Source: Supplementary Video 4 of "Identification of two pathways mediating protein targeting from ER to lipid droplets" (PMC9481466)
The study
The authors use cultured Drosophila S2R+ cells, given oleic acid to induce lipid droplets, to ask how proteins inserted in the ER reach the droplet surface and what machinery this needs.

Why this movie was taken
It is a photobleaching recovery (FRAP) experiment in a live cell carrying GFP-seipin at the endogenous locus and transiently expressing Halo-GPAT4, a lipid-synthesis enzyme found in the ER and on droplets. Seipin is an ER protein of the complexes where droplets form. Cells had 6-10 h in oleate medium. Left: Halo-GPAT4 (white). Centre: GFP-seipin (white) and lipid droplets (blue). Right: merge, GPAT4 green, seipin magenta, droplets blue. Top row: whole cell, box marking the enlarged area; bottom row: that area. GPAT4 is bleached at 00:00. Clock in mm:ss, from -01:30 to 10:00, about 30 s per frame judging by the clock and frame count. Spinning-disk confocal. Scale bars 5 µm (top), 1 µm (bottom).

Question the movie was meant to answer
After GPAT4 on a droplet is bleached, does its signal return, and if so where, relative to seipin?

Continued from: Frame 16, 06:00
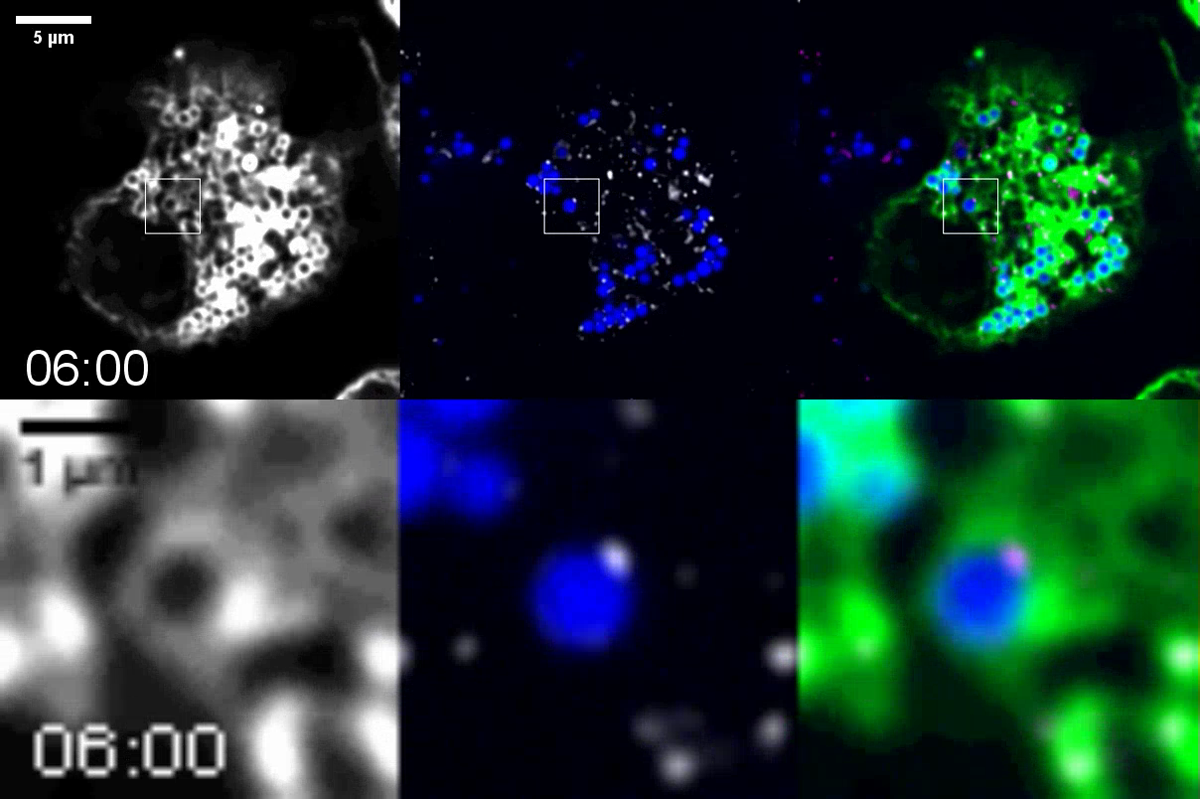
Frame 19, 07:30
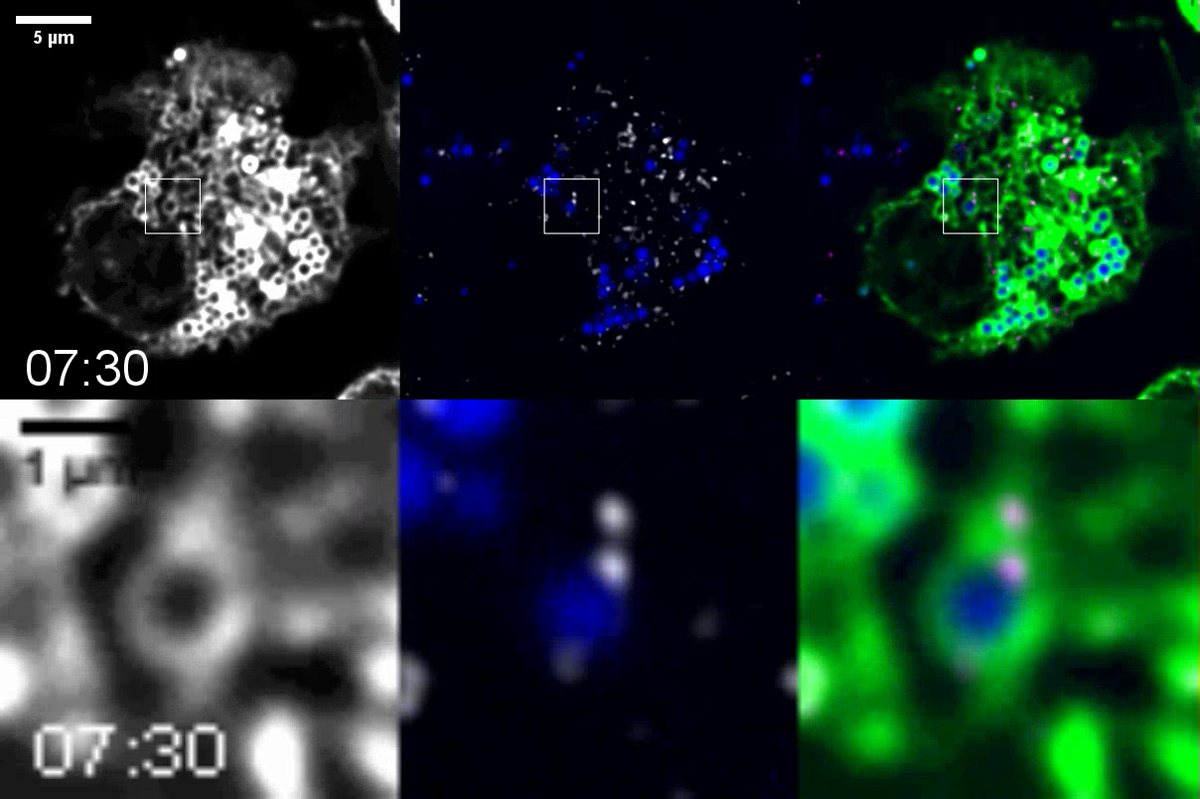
GPAT4 on the droplet has reached a low plateau rather than a fuller coat. A closed ring surrounds the dark oil core, but it is uneven: the flank and the part beside the main seipin focus are about twice as bright as the side facing a dark, GPAT4-poor gap. That free side is the best gauge of surface enzyme, because nearby ER cannot easily account for it, and it is no brighter than at 06:00. The ring stands out more mainly because the adjacent ER has dimmed. The closed ring still supports some GPAT4 in the monolayer, although a tight ER wrap is not excluded. The compact flank patch weakens by 07:00, as expected if GPAT4-rich ER moved away; its enzyme could also have spread onto the droplet.

The main seipin focus brightens at 06:30-07:00 and dims by 07:30, staying at the core's edge in each frame. A second focus emerges just beyond it, and GPAT4-bearing membrane lies beside the pair, probably ER leading to the contact. A faint focus also touches the opposite side. Oil signal has dimmed across the cell and new cell-edge detail appears, so a focal shift probably contributes to both the clearer ring and the seipin changes.

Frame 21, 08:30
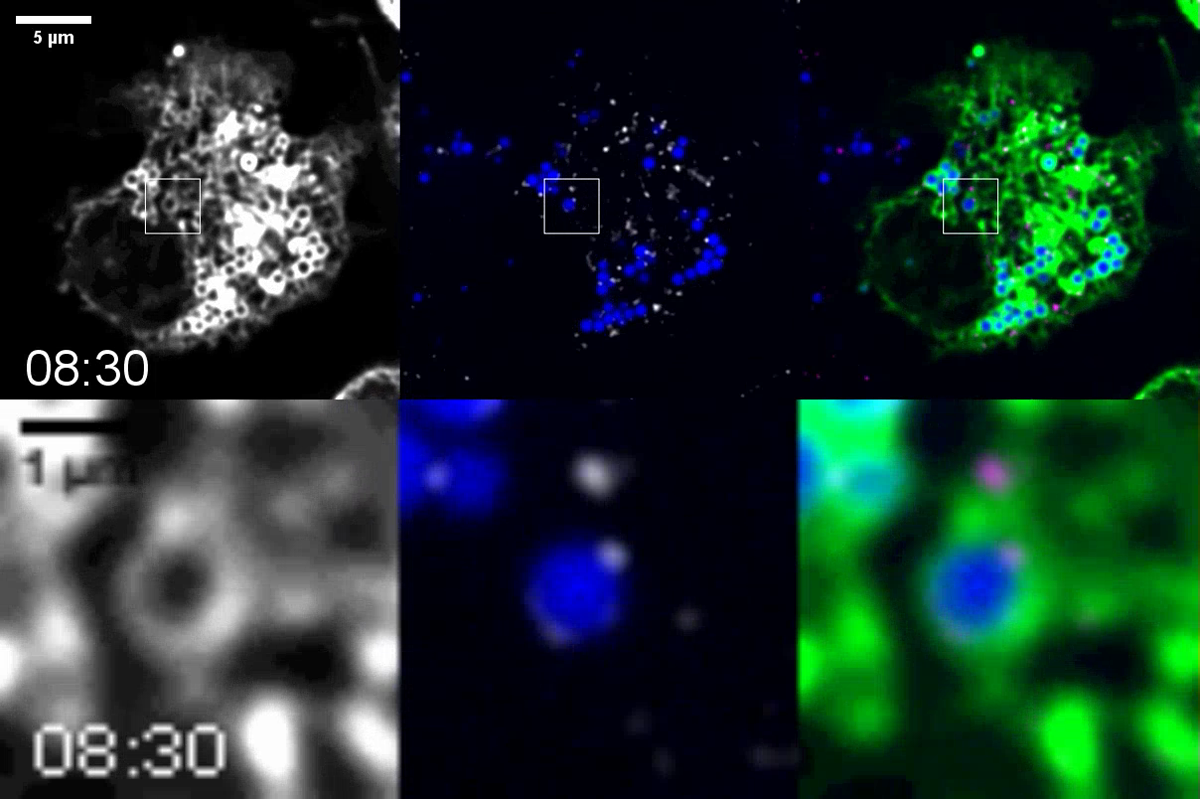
GPAT4 holds its modest coat on the droplet rather than gaining visibly, so recovery is very slow or at a plateau well below the pre-bleach level. The ring stays closed around the dark core at 08:00 and 08:30 even as the oil signal largely returns. That weakens the concern that a focal shift alone made the ring clear, though a close ER wrap remains possible. Bleached GPAT4 that stays on the monolayer, exchanging little with the ER, could account for such partial recovery.

The main seipin focus almost vanishes at 08:00, then reappears on the same part of the edge. Seipin dims across the whole cell at 08:00 as well, so leaving and re-entering focus is the simplest explanation, and detachment is not shown. The second focus separates from it, so it is probably mobile ER seipin. GPAT4-bearing membrane still projects from the ring near the main focus, consistent with an ER connection there but not proof of entry. The weak focus on the opposite side persists through 08:30, making it another candidate contact.

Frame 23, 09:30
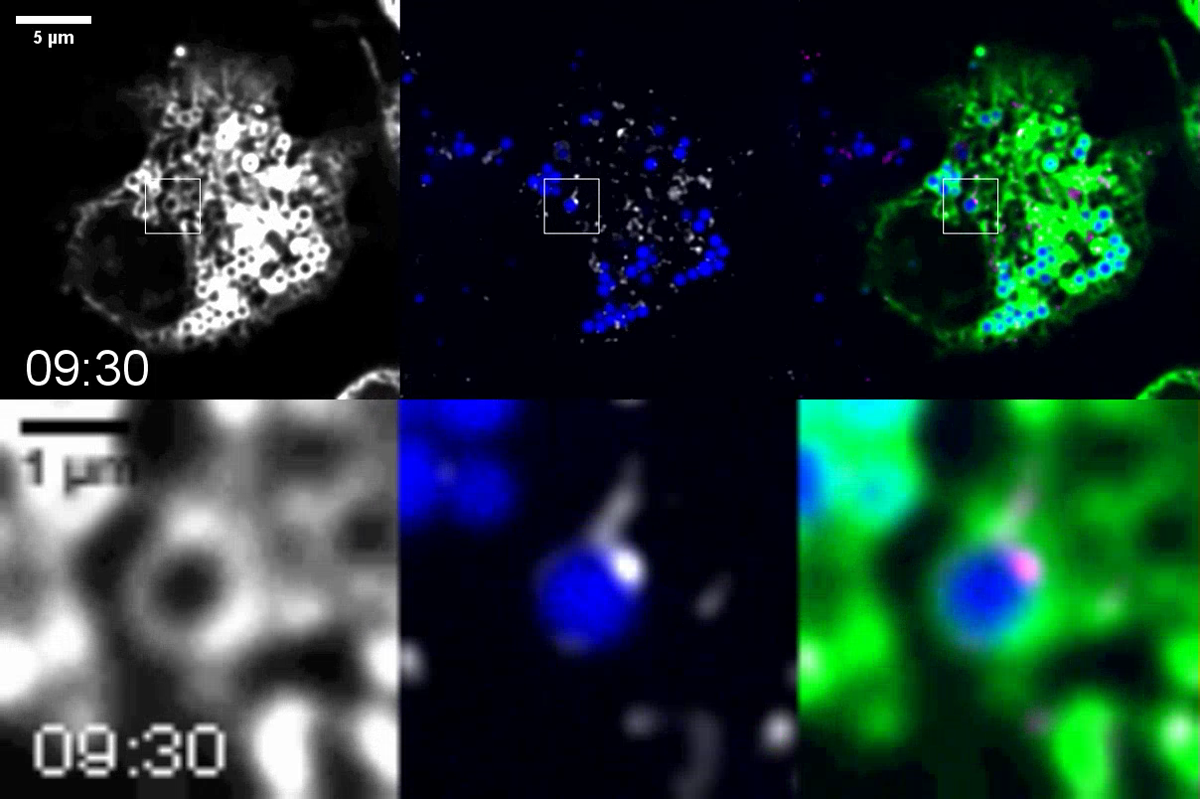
The droplet now looks tied to an ER tubule at its main seipin contact. At 09:00 a faint seipin strand joins the main focus to the outlying one, and by 09:30 a seipin streak runs outward from the droplet's edge beside the main focus, along GPAT4-bearing membrane. Seipin is probably moving along a tubule that reaches the contact, so the outlying focus I called separate at 08:30 may share that membrane. Seipin foci travel along the ER at about 1 µm/s in related S2 cells (PMC5035145), so movement during image capture could also draw such streaks, and other foci are elongated too. The main focus brightens in both frames as seipin recovers across the cell, so recruitment is not established.

GPAT4 brightens modestly around the droplet by 09:30, especially on the seipin-bearing half, but the unbleached remainder of the cell and the adjacent ER brighten by about as much or more, and the side facing the gap does not gain. The droplet has therefore not clearly taken up more enzyme, and the plateau I suggested at 08:30 still fits. The coat remains well below its pre-bleach level. An ER path to the droplet is more plausible, but GPAT4 passage through the seipin site is still not directly seen.

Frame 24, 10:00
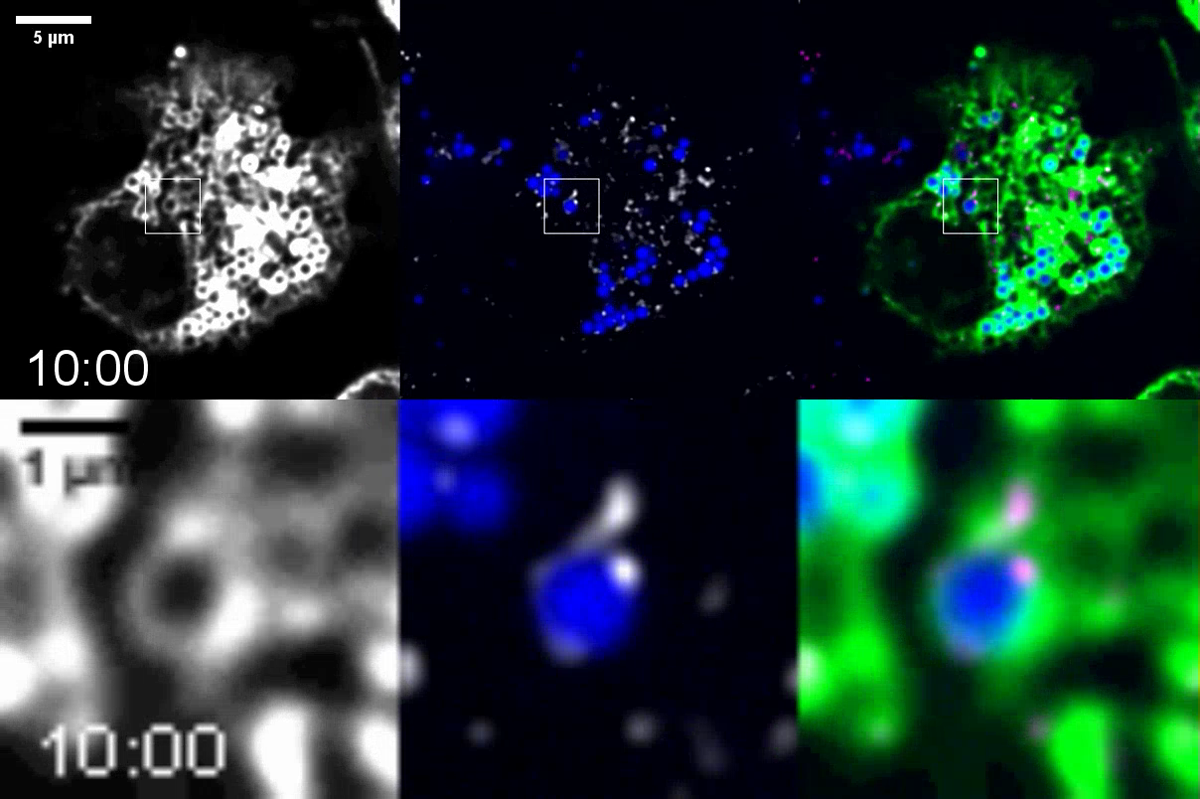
GPAT4 is still only partly restored on the droplet after ten minutes: its ring gains little in this interval and remains far below the saturated pre-bleach coat. The brightest GPAT4 lies on either side of the main seipin focus, near the streak's base and on the flank, rather than at the focus itself. Other work proposes that GPAT4 reaches established droplets through late-forming ER bridges separate from seipin, although whether such bridges exist or seipin-connected droplets simply become more receptive is debated (PMC12687460). This pattern fits separate bridges, but overlapping ER could also make these peaks, so no entry site is resolved.

The seipin streak has become a bright outlying focus with a tail to the droplet. Its persistence favours a real ER tubule over motion blur alone. The tail meets the droplet's edge beside the main focus, with a clear gap between them, so at 09:30 I tied the tubule too firmly to that contact. The main focus stays put, and weaker seipin elsewhere on the edge leaves other contacts possible.

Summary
GPAT4 moves between the ER bilayer and the monolayer of oil droplets wherever their membranes connect; seipin marks ER contacts where droplets form. Before bleaching, GPAT4 saturates the chosen droplet's coat, and a seipin focus sits at the edge of its oil core. At 00:00 the bleach darkens the coat and, in a gradient reaching about 5 µm, the surrounding ER; the far side of the cell loses under a tenth. At 00:30 the surface is still dark. Between 01:30 and 03:00 the ER refills and a ring appears with it, beside a bright patch. Both have nearly levelled off by about 05:00. Later brightening near 09:30 is shared by the whole cell, and the ring ends far below its starting level. ER supply probably sets the early pace; the ring briefly gains on the ER around 04:30, then stalls. Seipin sits on the droplet in almost every frame. The main focus keeps one part of the edge from 01:30, fading with the cell-wide signal at 08:00, but seipin rearranged at 01:00, so it may not be the pre-bleach focus.

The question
This movie answers partly. GPAT4 returns, incompletely: comparing 00:30 with 03:00, 07:30 and 10:00 shows a ring rebuilt around the dark core, although overlapping ER adds to it. Where it enters is not resolved. The strongest signal repeatedly lies away from the main seipin focus: beside the droplet at 03:00, in the compact patch at 05:00-06:00, and to either side of the focus at 10:00. A weaker seipin focus appears near that patch at 01:30 and 05:00, however, so the patch is not clearly seipin-free. The pattern fits entry through bridges separate from seipin, which other work proposes and which remains debated (PMC12687460), but does not prove it. In human cells a GPAT4-derived cargo was tracked crossing at seipin contacts (PMC13278972). Enzyme could also spread between frames, and a bright patch may simply be ER.

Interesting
First, GPAT4 recovers most of its signal in the adjacent ER but at most about two thirds on the droplet, and probably less because the starting coat was saturated. Enzyme already on the monolayer may be held there, exchanging little. I am moderately confident of the difference and less sure of its cause. In the companion example a droplet in the enlarged area ends with a ring several times brighter than the ER, so the plateau may differ between droplets. Quantifying unsaturated recovery, or photoactivating GPAT4 on one droplet and watching for escape, would test this.

Second, one droplet near the bleached region, with seipin around it, seems to carry little GPAT4 at -01:30 and still does at 10:00. Seipin contact may not suffice for loading, and droplets may differ in access. Confidence is low, because it may lie out of focus. Volumetric tracking of many droplets, combined with fast electron microscopy of the same cells, could test for missing bridges.

Third, a seipin tail reaches the droplet beside the main focus at 10:00. Seipin may travel along a tubule to a second contact. Confidence is low to moderate; faster imaging with an independent ER marker would distinguish this from motion blur.

One caution bears on all seipin readings: a haze in the seipin image appears around the droplet at the bleach, here and in the companion movie. It is probably bleached dye showing in that image, so brighter seipin just after 00:00 is not recruitment.

